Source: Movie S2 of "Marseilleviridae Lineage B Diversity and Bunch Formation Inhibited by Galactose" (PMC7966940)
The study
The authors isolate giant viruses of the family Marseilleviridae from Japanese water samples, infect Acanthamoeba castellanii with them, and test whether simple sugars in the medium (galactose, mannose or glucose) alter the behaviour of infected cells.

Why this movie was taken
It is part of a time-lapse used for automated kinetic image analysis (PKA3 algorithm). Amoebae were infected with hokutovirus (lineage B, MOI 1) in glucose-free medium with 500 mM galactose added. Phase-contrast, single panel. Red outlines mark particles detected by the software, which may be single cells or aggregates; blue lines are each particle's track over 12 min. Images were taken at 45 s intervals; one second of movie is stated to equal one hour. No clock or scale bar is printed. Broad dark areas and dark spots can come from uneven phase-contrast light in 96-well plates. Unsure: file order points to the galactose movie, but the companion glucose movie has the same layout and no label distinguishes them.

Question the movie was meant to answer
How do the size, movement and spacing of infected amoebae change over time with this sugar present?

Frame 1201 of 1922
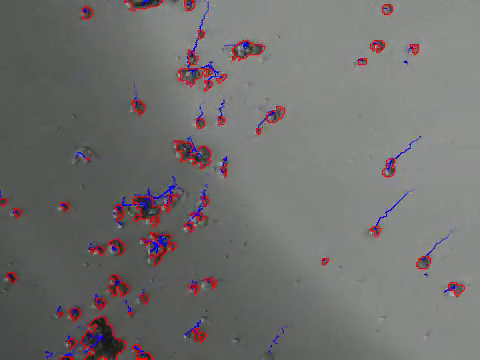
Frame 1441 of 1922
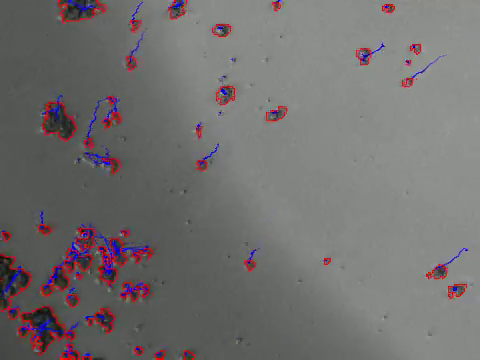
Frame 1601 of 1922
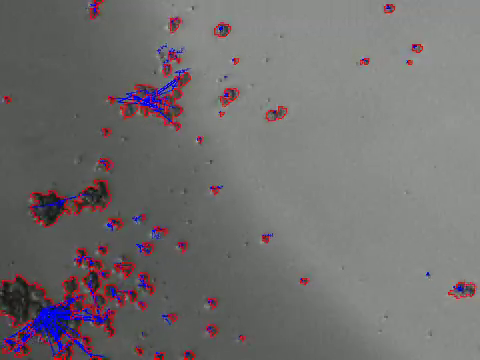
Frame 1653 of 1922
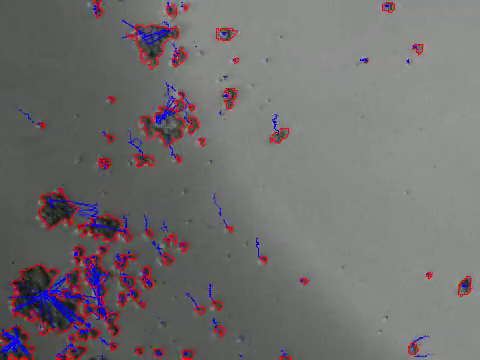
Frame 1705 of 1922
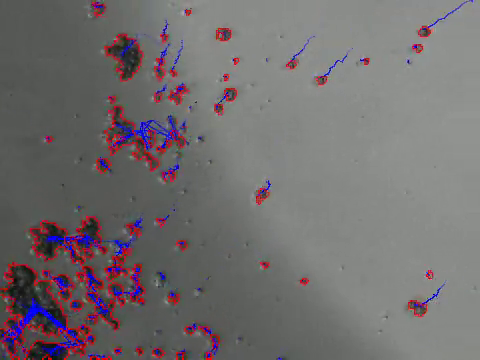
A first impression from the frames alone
Passing clumps may clear the floor of amoebae that flow alone had not dislodged. Sampled frames show three single amoebae on the downstream side holding nearly fixed positions for hours (roughly frames 714, 769 and 823 to 1317, about 6 to 7.5 h at 45 s per frame) while neighbours drift past. By frame 1372 a dense mass covers the places of two of them, and by 1427 another dense body covers the place of the third. The cells do not reappear once the first mass has moved on. Note 6 described one such loss; three suggest a rule. Inference: clumps may recruit even well-gripped cells, through surface bonds stronger than floor grip or through extra drag when the cell is touched. Adding normal cells to bunches is already proposed for hokutovirus, but here the recruiter would be the moving clump and the recruit a stationary cell.

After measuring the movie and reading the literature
Passing clumps pick up some gripped amoebae
Three amoebae that had held their places on the floor for hours were lost when clumps of virus-infected amoebae reached them, but across two movies a cell was still in place after 24 of 42 such contacts, so clumps pick up some cells without reliably clearing the floor.

Two limits first. The tests that would show why cells are taken, with labelled infected and uninfected cells or a viability marker, cannot be run on these movies. The test of a clearing rule could be run, and came out against it: a cell was still in place after 24 of 42 contacts at 32 sites.

The first reader saw three amoebae hold still for hours and vanish when dense clumps passed. The pixels agree for 3 of 3. B and A held for about 8.5 hours and C for 7.5, with tracking gaps. None leaves before contact and none is there once the clump has gone. B is clearest: touched at 1341-1345, it becomes a bump on the clump's edge and moves off with it. A does much the same from 1365 to 1385. C is different: a drifting cell and then a small group join it before the dense clump arrives after 1405, so it was already part of an aggregate.

Survivors weaken the rule. A's own site was overrun near frame 861 and held a cell again at 881, though that clump was about a quarter the size of the later one. A small cell elsewhere outlasted two large clumps. In the companion movie two small cells lay under a clump of about 6,900 px, reappeared within two pixels and stayed to the end.

Contact may still raise the chance of loss. Automatically found contacts left 23 of 39 sites occupied, against 176 of 215 intervals without contact. Stratified by movie and time the odds ratio is 0.52, p = 0.09, and resampling whole sites gives 0.27-1.08. Adding A and C by hand gives 0.46 (0.24-0.93), but they were chosen because they vanished. Early in the main movie contact makes almost no difference, 14 of 24 against 22 of 35. Occupancy also cannot prove that the same cell stayed.

The simplest reading is that moving bunches pick up some of the still cells they meet. Pick-up is seen for B and A. A virus-induced bond, drag or pushing are all untested, as is infection of the cells taken. The claim covers these two hokutovirus movies only.

This is already in print. The source Discussion says hokutovirus bunches move and capture healthy amoebae, though its figures, including S2 and S3, follow no single contacts. Tupanvirus bunches were shown to remove adherent uninfected amoebae from flasks. What remains is a single-cell view of a known behaviour and the mild point that capture often fails.

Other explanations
Shear or pushing without specific adhesion, about 15%: for, lost cells tended to be larger (median 151 against 83 px, p = 0.15); against, B and A travel with the clump edge. Drag and adhesion cannot be separated.
Stepwise aggregation with the still cell as an anchor: seen for C, so C is a poor example of a moving clump recruiting a lone still cell. It is a form of the same bunching.
Merely hidden beneath the clump: excluded for A, B and C, whose sites are bare once the clump leaves; correct for two cells in the companion movie.
Background detachment, about 5% for these three because timing matches contact: still, 39 of 215 uncontacted intervals end unoccupied (this includes failed outlines).
Outline merging artefact, about 5% as a full explanation: the unoutlined halo and cell body also go. Automatic 'occupied' cannot prove the same cell remained, as a newcomer can settle there; this applies to A's site at 881.

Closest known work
Nearest: PMC6336878 (passages opened). Tupanvirus bunches added to flasks of uninfected A. castellanii for 30 min 'attached to and hijacked uninfected cells, causing a significant decrease of remaining adherent cells', against an APMV control. Same: bunches take adherent cells off the floor. Differs: another virus, bulk count. Left as new: only single-cell film of it for hokutovirus, and the count of survivors.
PMC7966940 (source, opened): says hokutovirus bunches move and capture healthy cells; no single contacts counted.
PMC6543897 (passages opened): hokutovirus bunches contain normal and infected cells; composition only.
PMC6988830 (passages opened): PKA3 time-lapse of hokutovirus, bunch growth and biased movement; no still cells meeting clumps in the passages read.
PMC8552732 (not opened, search abstract only): kinetics with other giant viruses.

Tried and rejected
A first counter with a dark-pixel mask was inflated by shading and dropped for red outlines only. 'Every contact removes the cell' is rejected by survivors in both movies. A size rule is not significant. The pooled contact effect (p = 0.003) weakens when stratified (p = 0.09) and its site-resampled interval includes no effect unless A and C are added by hand. The earlier survival of A is weak evidence against capture, as that clump was about a quarter the size of the later one. Fate of captured cells inside a bunch could not be followed.

